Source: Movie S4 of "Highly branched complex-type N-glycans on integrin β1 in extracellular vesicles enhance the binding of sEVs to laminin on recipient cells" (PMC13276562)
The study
The authors alter glycans on small extracellular vesicles (sEVs) from mouse B16 melanoma cells, by enzymes, gene knockout or integrin β1 mutations, and test how the sEVs interact with laminin on recipient cells.

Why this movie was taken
It is the wild-type control for the mutant series. The sEVs come from integrin β1-knockout B16 cells re-expressing wild-type human integrin β1 ("ITGB1 rescued"). They were incubated for 30 min with a living mouse embryonic fibroblast (iMEF). Green: single sEVs, TMR-labelled through a Halo7-tagged tetraspanin (CD81 in the paper, CD63 in the supplementary legend). Magenta: antibody-labelled laminin, super-resolution dSTORM, each image built from a sliding window of 1002 raw frames (about 5 s). The apical cell surface was imaged. One merged panel follows a title card; white and yellow arrows added by the authors mark sEV particles. Recorded at 33 frames/s, played at 5; clock in seconds. Scale bar 2 µm.

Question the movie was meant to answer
Where are the sEVs relative to the laminin structures, and how do both behave over time?

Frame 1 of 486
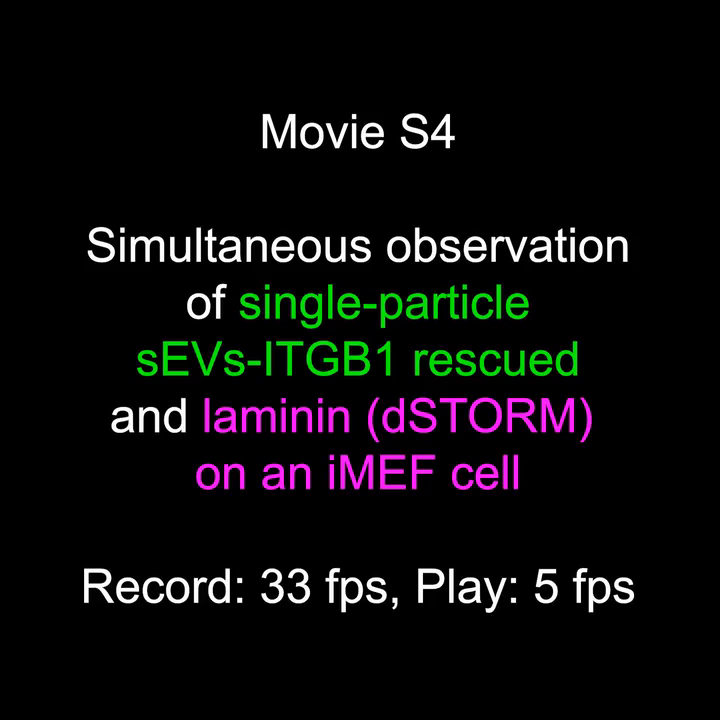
The system is a meeting between small extracellular vesicles and the matrix-coated surface of a living fibroblast. Tumour cells such as B16 melanoma release sEVs, typically around 100 nm across, whose membranes carry tetraspanins and integrins. Integrin β1 pairs with an α subunit, and in other work α3β1 and α6β1 bind laminin, a large secreted αβγ heterotrimer that cells hold at their surface through their own integrins and dystroglycan. An sEV could therefore dock on laminin already displayed by the recipient, rather than directly on its plasma membrane. Integrin β1 is heavily N-glycosylated, and its glycans can affect its folding, conformation and ligand binding, which is why the study alters them.

Here the knockout sEVs have regained wild-type human integrin β1, so they give the baseline for the mutants. The Halo7-tagged tetraspanin reports where each vesicle is, not whether its integrin is engaged. If laminin captures the sEVs, they should stay on or beside laminin structures and share their motion; loosely held ones should wander or leave. Each laminin image pools about 5 s, so faster matrix movements will be averaged.

This frame is only the title card, so no vesicle, laminin or cell state can be read yet. After 30 min of incubation, some sEVs have probably already bound.

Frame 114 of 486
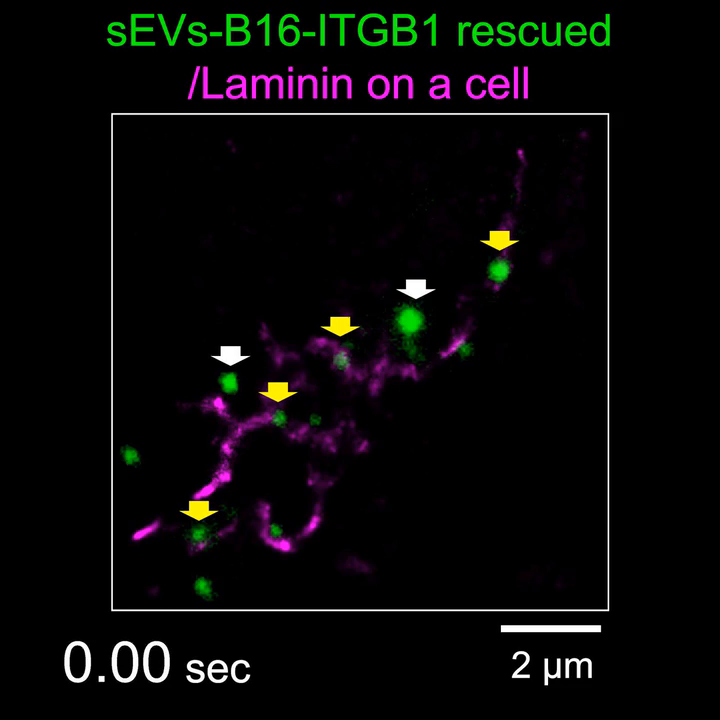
At time zero, the fibroblast displays laminin as a sparse, branched set of strands and patches on its apical surface rather than an even coat. In other work, laminin bound to integrins and dystroglycan can polymerise and be gathered by cortical actin, which might explain this pattern; gaps could also reflect incomplete antibody labelling.

About a dozen sEVs are present, mostly on or near these strands. The four yellow-arrowed vesicles touch or overlap laminin, as expected if their integrin β1 had docked there. The two white-arrowed ones lie apart: one about 0.3 µm from the nearest laminin edge, the brightest about 0.8 µm from a clear strand. Probably they are held by something else, by undetected laminin, or only loosely. In a related study with the same kind of imaging, yellow marked sEVs within 0.1 µm of a laminin boundary and white marked those lying alone (PMC12042775), so the colours probably mean the same here. The brightest vesicle may carry more tagged tetraspanin, or be a small cluster.

Because diffraction enlarges each sEV spot, overlap means proximity, not proven binding. One moment cannot show who stays.

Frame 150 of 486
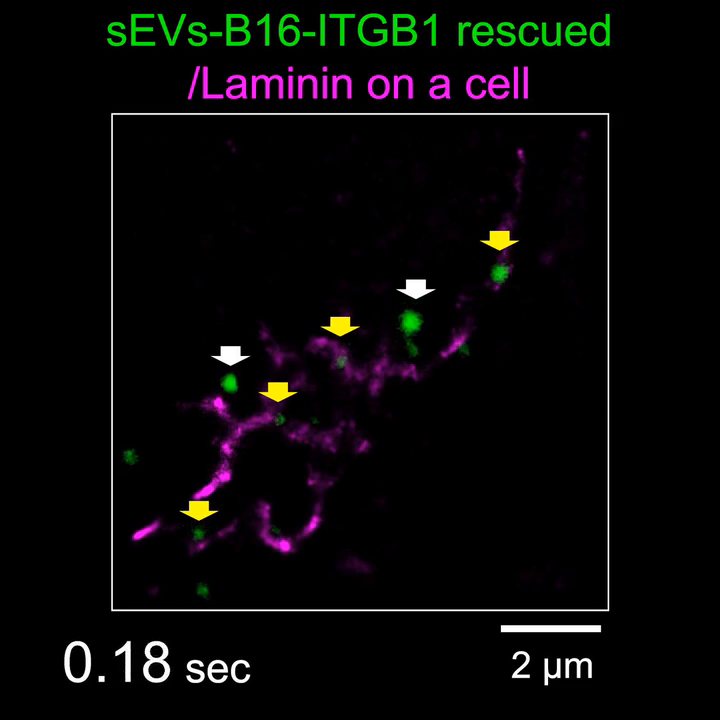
Every sEV that can be followed stays tethered over these 0.18 s. A free 100 nm vesicle in water would typically diffuse more than 1 µm in that time, yet the arrowed sEVs shift by well under 0.1 µm. This includes the two white-arrowed ones beside the laminin, so simple free drifting no longer fits them; they are probably held by another receptor, by unlabelled laminin, or by a crowded cell-surface coat. Staying put therefore does not by itself identify integrin β1–laminin binding.

Nearly all sEVs dim together, whether on laminin or off it, and some faint ones almost disappear. Shared TMR bleaching is the likely cause, rather than vesicles detaching or being taken up. A dimmer spot between the brightest sEV and the laminin strand is now more distinct, possibly a second vesicle.

The laminin strands look unchanged, but images 0.18 s apart share about 96% of their 5 s window, so this cannot yet show that the matrix is immobile.

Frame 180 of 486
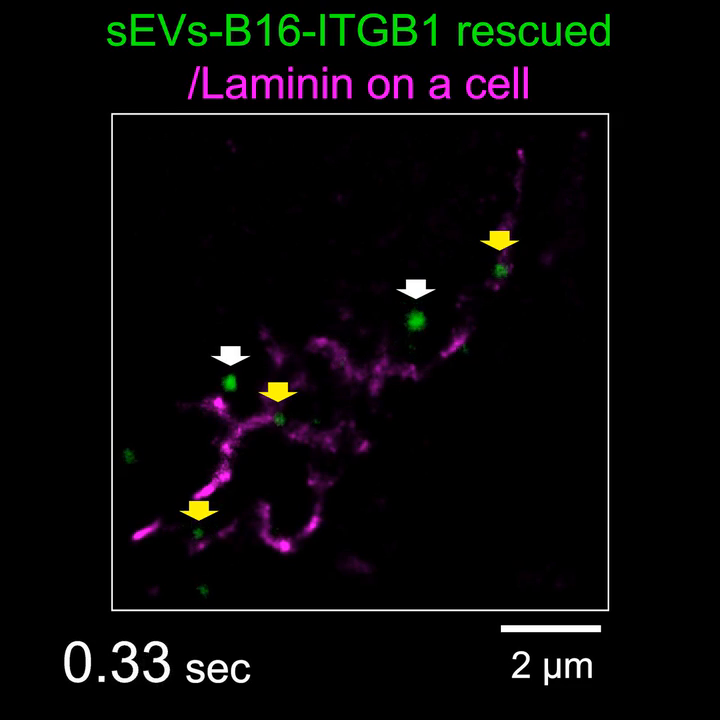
The docked sEVs remain confined to the fibroblast surface, but one yellow-arrowed vesicle, on the winding laminin strand nearest the brightest sEV, can no longer be followed. It fades in place over several images, and its arrow is gone by 0.33 s. An sEV leaving for the medium would more likely vanish abruptly or move away, so bleaching of its last few TMR-labelled tetraspanins is probable, and the vesicle may still be bound. The yellow-arrowed vesicle on the outermost strand also dims without leaving it.

The brightest, white-arrowed sEV creeps sideways by about 0.1 µm, while the other white-arrowed one stays put, so whole-cell drift cannot explain the shift. It may be moving on a flexible or mobile tether, though uneven bleaching within a cluster could mimic this, since its signal falls by about 40% meanwhile. Its dim neighbour does not follow it, favouring a separate vesicle, then nearly disappears after 0.30 s; blinking, bleaching and release cannot yet be told apart. Laminin shows no clear rearrangement.

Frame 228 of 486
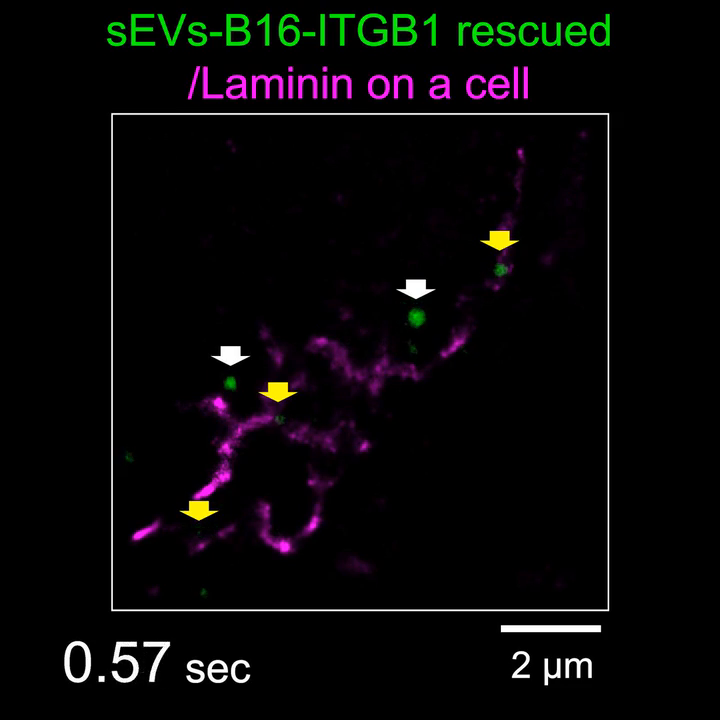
The fibroblast still holds its sEVs in place, both on laminin and beside it. The vesicle on the central laminin branch and the one on the thin outer strand keep their positions through 0.57 s, although the central one loses about two-thirds of its signal after 0.48 s. The yellow-arrowed vesicle beside the short lower strand flickers and is then almost lost, without moving away. With so few TMR-labelled tetraspanins left, blinking and bleaching probably explain this better than detachment.

The brightest, white-arrowed sEV shifts by roughly 0.07 µm, now mainly away from the nearest laminin strand, while the other white-arrowed vesicle holds within about 0.01–0.02 µm. It has not returned toward its starting point, from which it now lies about 0.15 µm away, so this is a slow net displacement rather than jiggling about one anchor. A mobile tether would fit, but it has also lost about three-quarters of its signal, so uneven bleaching within a cluster could still mimic it.

Its dim neighbour reappears in nearly the same place by 0.48 s, which favours blinking or a brief change in depth over bleaching or release. The laminin network shows no visible rearrangement, but its images still overlap heavily in time.

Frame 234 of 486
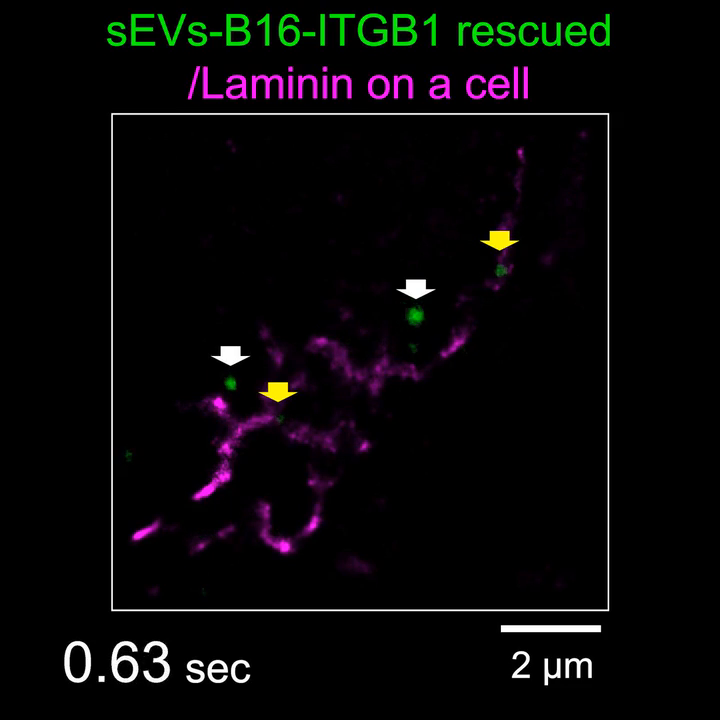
The sEV beside the short lower laminin strand is now lost to tracking: its signal is gone at 0.63 s and the authors have dropped its arrow. It had already flickered down in place, so the last TMR-labelled tetraspanins probably bleached or went dark. Release cannot be excluded, since a freed vesicle would diffuse too fast to leave a clear spot. An unarrowed sEV farther from laminin, near the lower edge, also fades sharply, but a faint trace remains in the same position, so it has probably dimmed rather than left. Signal loss both near and away from laminin points to the dye more than to integrin β1 letting go, and makes each track a minimum estimate of binding time.

The remaining arrowed sEVs stay tethered, though the one on the central laminin branch dims by about half. The brightest shifts by only about 0.04 µm, continuing its slow displacement away from the laminin strand. Laminin is unchanged, as expected over 0.06 s with nearly identical averaging windows.

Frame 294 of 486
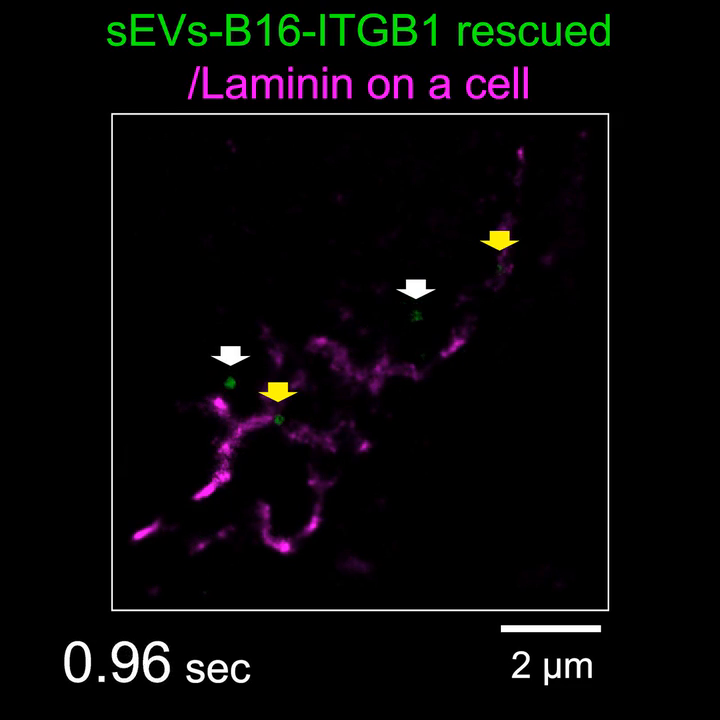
The fibroblast keeps its four arrowed sEVs tethered for another 0.33 s. The vesicle on the central laminin branch gives the best evidence: faint at 0.63 s and nearly dark by 0.69 s, it recovers by 0.96 s in the same place. Bleached TMR does not recover, so blinking or a small change in depth is more likely, with the vesicle probably docked throughout. The unarrowed sEV near the lower edge also brightens again in place around 0.78 s before fading, which supports dimming rather than departure in the earlier drop.

The brightest, white-arrowed sEV loses most of its signal progressively after 0.66 s but shifts by less than 0.05 µm, so its earlier displacement has stopped. Serial bleaching of many tagged tetraspanins fits; uptake is less likely this fast, though not excluded. Its dim neighbour goes dark by about 0.75 s, and a very faint signal shows near 0.84 s about 0.2 µm away, between the end of the winding strand and the brighter laminin patch beyond; this could be the neighbour shifted or another vesicle. The other white-arrowed vesicle keeps its position, so holding still is not unique to sEVs on visible laminin. The outer-strand vesicle fades in place, and the laminin network does not visibly rearrange.

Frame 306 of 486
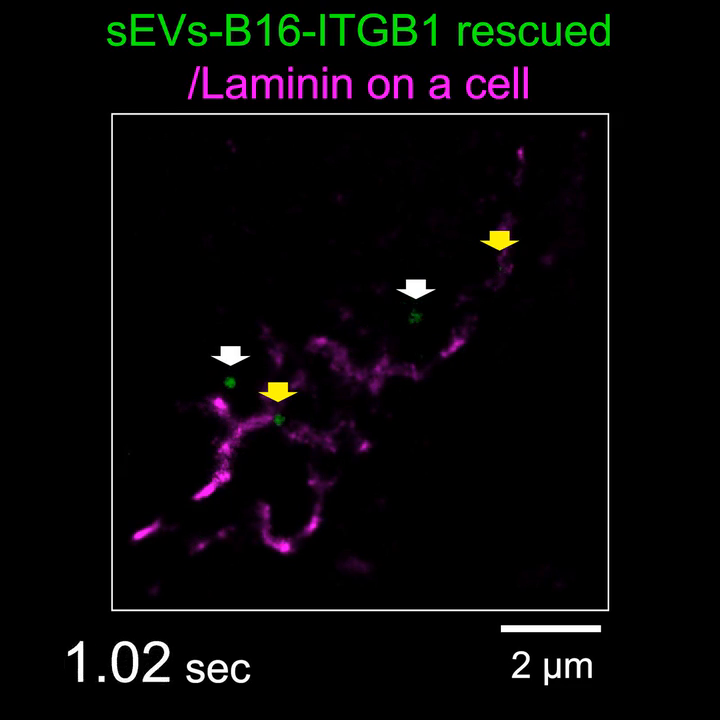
The fibroblast's tethered sEVs show no clear change in attachment over these 0.06 s. The vesicle on the central laminin branch stays where it recovered and brightens further at 0.99 s, supporting continued docking through its earlier dark spell. It sits where one laminin strand ends and a fainter patch begins; sparse antibody labelling might hide laminin bridging that gap, so its exact contact cannot be read.

The formerly brightest, white-arrowed sEV dips at 0.99 s and by 1.02 s is somewhat brighter than at 0.96 s, with only about 0.04 µm of apparent shift. Such a rebound at low signal is flicker on top of bleaching, not evidence of movement. The other white-arrowed vesicle also holds still beside the laminin. The outer-strand vesicle is now barely detectable although its arrow remains, so continued attachment there can no longer be judged. The laminin network keeps its shape, but its averaging windows are almost identical.

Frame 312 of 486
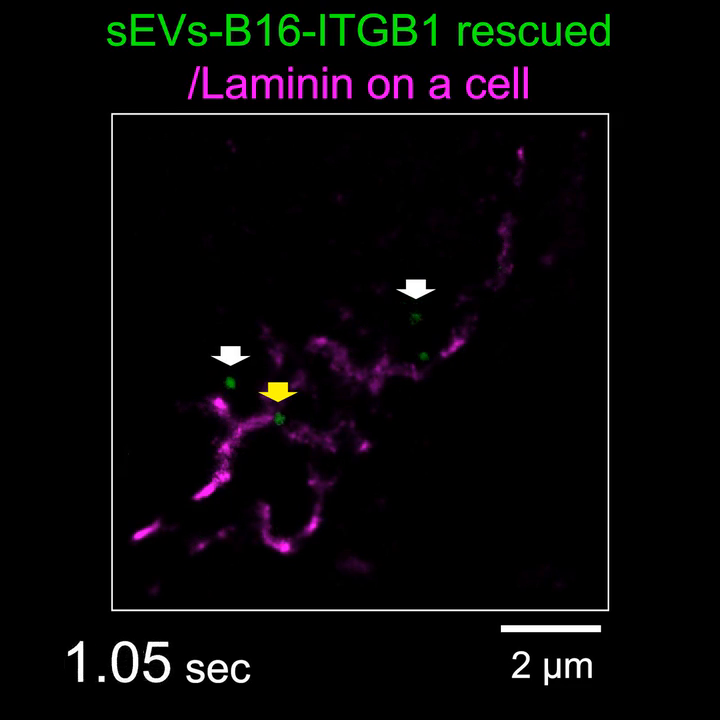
The main change on the fibroblast surface is an unarrowed sEV that becomes clearly visible at 1.05 s, about 0.3 µm from the end of the winding laminin strand and a similar distance from the edge of the brighter patch beyond it. A vesicle landing from the medium could appear this abruptly. However, a faint trace had already flickered at this site around 0.84 s, so a resident vesicle whose TMR blinked back on is likelier. It lies about 0.2 µm from where the dim neighbour was last seen, so it could be that vesicle after a small shift, or a separate one. Faint laminin signal crosses the gap about 0.2 µm away, so contact with laminin remains unproven.

The authors drop the outer-strand vesicle's arrow, with only a doubtful trace left on the laminin. Having faded in place, it has probably bleached rather than detached. The vesicle on the central branch and both white-arrowed sEVs stay tethered, the one nearer the new signal dimming further. Laminin is unchanged, as expected over 0.03 s.

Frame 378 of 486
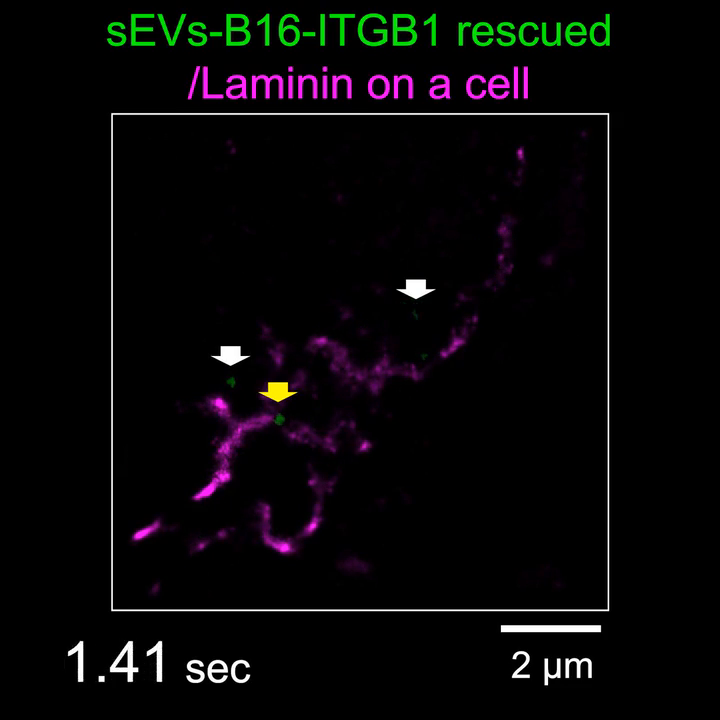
The fibroblast surface still holds the sEV on the central laminin branch, which stays at the strand end through 1.41 s. It brightens to its highest level since about 0.15 s by 1.35 s, then falls to half by 1.41 s, all in place. Its persistence fits stable docking, though the integrin β1 contact itself is not visible. The white-arrowed sEV nearby is just as still but loses about two-thirds of its signal, so tethering remains equally firm beside visible laminin while its dye runs down.

The other white-arrowed sEV and the vesicle that appeared at 1.05 s behave differently. The newcomer brightens at 1.08 s while the arrowed one is dim, then they swap at 1.14 s, each in place about 0.8 µm apart. Opposite changes argue against a shared shift in membrane depth and favour independent TMR blinking. Both then fade almost to nothing by 1.35 s, yet weak traces return at the same sites by 1.41 s, so both are probably still resident and largely bleached.

Laminin keeps its shape; since time zero only about 28% of its averaging window has been replaced, so slow remodelling could still be hidden.

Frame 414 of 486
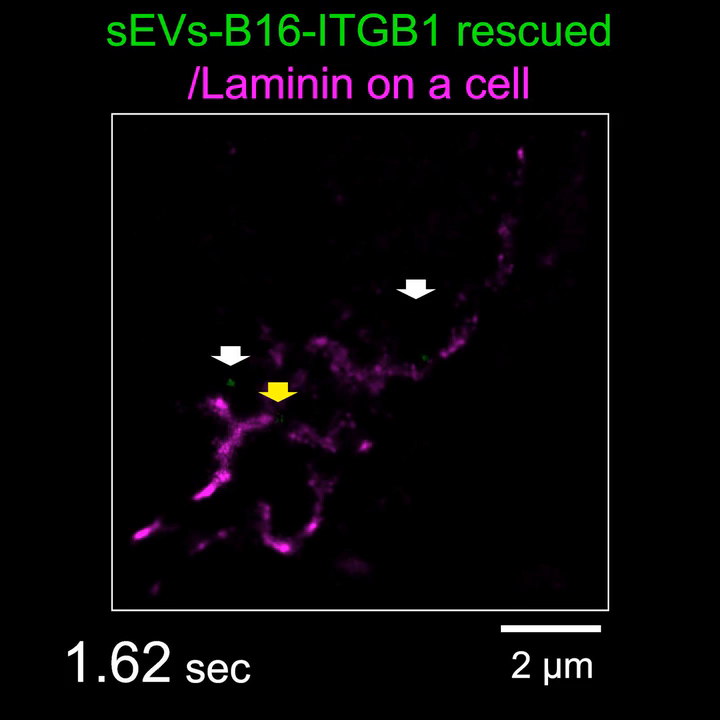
The sEV on the central laminin branch probably stays docked but loses most of its signal. It drops about tenfold within 0.06 s after 1.41 s, then leaves only weak traces at the strand end through 1.62 s. So quick a fall suggests that only a few TMR-labelled tetraspanins were still emitting. The white-arrowed sEV about 1.2 µm away also falls until 1.47 s, so a shared change in focus or membrane depth could contribute at first. It then recovers in place by 1.56 s while the central one stays dim, so that cannot be the whole explanation.

The formerly brightest white-arrowed sEV gives its last faint trace around 1.50 s and can no longer be judged, though its arrow remains. The vesicle first seen clearly at 1.05 s goes dark, then returns at essentially the same site by 1.62 s, which favours a blinking, tethered resident. A small laminin punctum builds up about 0.1 µm from it after about 1.44 s, at the faint bridge across the gap. Antibody labelling may therefore have missed laminin there earlier, so this vesicle may not be free of laminin after all.

Laminin otherwise keeps its layout to within about 0.03 µm, with about a third of its averaging window replaced since time zero.

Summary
The fibroblast displays laminin as branched strands and patches on its apical surface, and integrin β1 on melanoma sEVs can, from other work, bind laminin. At 0 s about a dozen sEVs sat mostly on or near these strands. They were already attached after 30 min, and no clear landing was seen. Vesicles that could be followed stayed in place, both on laminin and about 0.3–0.8 µm from it; free vesicles would have diffused more than 1 µm within 0.18 s. The brightest off-laminin sEV shifted by a net 0.15 µm by about 0.6 s, then held nearly still for about 0.5 s.

The main change was loss of TMR signal. Arrowed laminin-associated vesicles were lost by 0.33, 0.63 and 1.05 s, all fading in place. The central-branch vesicle nearly vanished at 0.69 s, recovered by 0.96 s, nearly vanished again at about 1.5–1.6 s, and was back at the same site by 1.77 s and at the end, 2.01 s. Its position varied by only about 0.03 µm throughout. Blinking and bleaching explain this better than release. Laminin kept its overall layout to within about 0.03 µm, becoming slightly more granular in its faint parts.

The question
The movie answers partly. Several sEVs overlap or touch laminin, while others lie clearly beside it (0.33 s, frame 180). In a related study, yellow marked sEVs within 0.1 µm of laminin and white those lying alone (PMC12042775), so the colours probably separate these classes here. Four or five of the 12 initial sEVs lie within about 0.1 µm of laminin, against about 10–18% for random positions in this field; this suggests enrichment, but from one cell and few vesicles. Both classes are nearly immobile while visible (frames 180, 234 and 312). Overlap is not proven binding, because sEV spots are diffraction-limited. Nor can this control alone show that integrin β1 or its glycans cause attachment; in other work GM1 on sEVs also binds laminin (PMC12042775). In the N269Q mutant movie, arrows mark five off-laminin sEVs and one on laminin, against two and four here, but that is one field each, with similar signal loss. Dye loss hides true binding times, and only about 40% of laminin's 5 s averaging window was replaced by 2.01 s, so matrix movement is poorly tested.

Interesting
First, some sEVs beside laminin are held as firmly as those on it; in the N269Q movie an off-laminin sEV also stays in place for nearly 2 s. Other receptors, the glycocalyx or unlabelled laminin might hold them. The stillness is clear, the cause unknown. Test: label a second matrix component, remove heparan sulphate or block laminin, and compare residence times using brighter dyes.

Second, the central-branch sEV sits where a strand meets a gap, and the vesicle clear from 1.05 s lies near another strand end (frame 312). A laminin punctum then builds up about 0.1 µm from the latter after about 1.44 s, so incomplete labelling may make some sEVs look laminin-free. Strand ends might also expose binding sites, or an sEV might block antibody from laminin beneath it. Confidence is low with two examples. Test: compare distances to strand ends with randomised positions, and image laminin before and after adding sEVs.

Third, the brightest sEV shifts by a net 0.15 µm and then stops, while another stays within about 0.03 µm. This could be a mobile tether or uneven bleaching within a cluster, as it lost about three-quarters of its signal meanwhile. Confidence is low to moderate. Test: track with two membrane dyes and check cluster size by correlative electron microscopy.

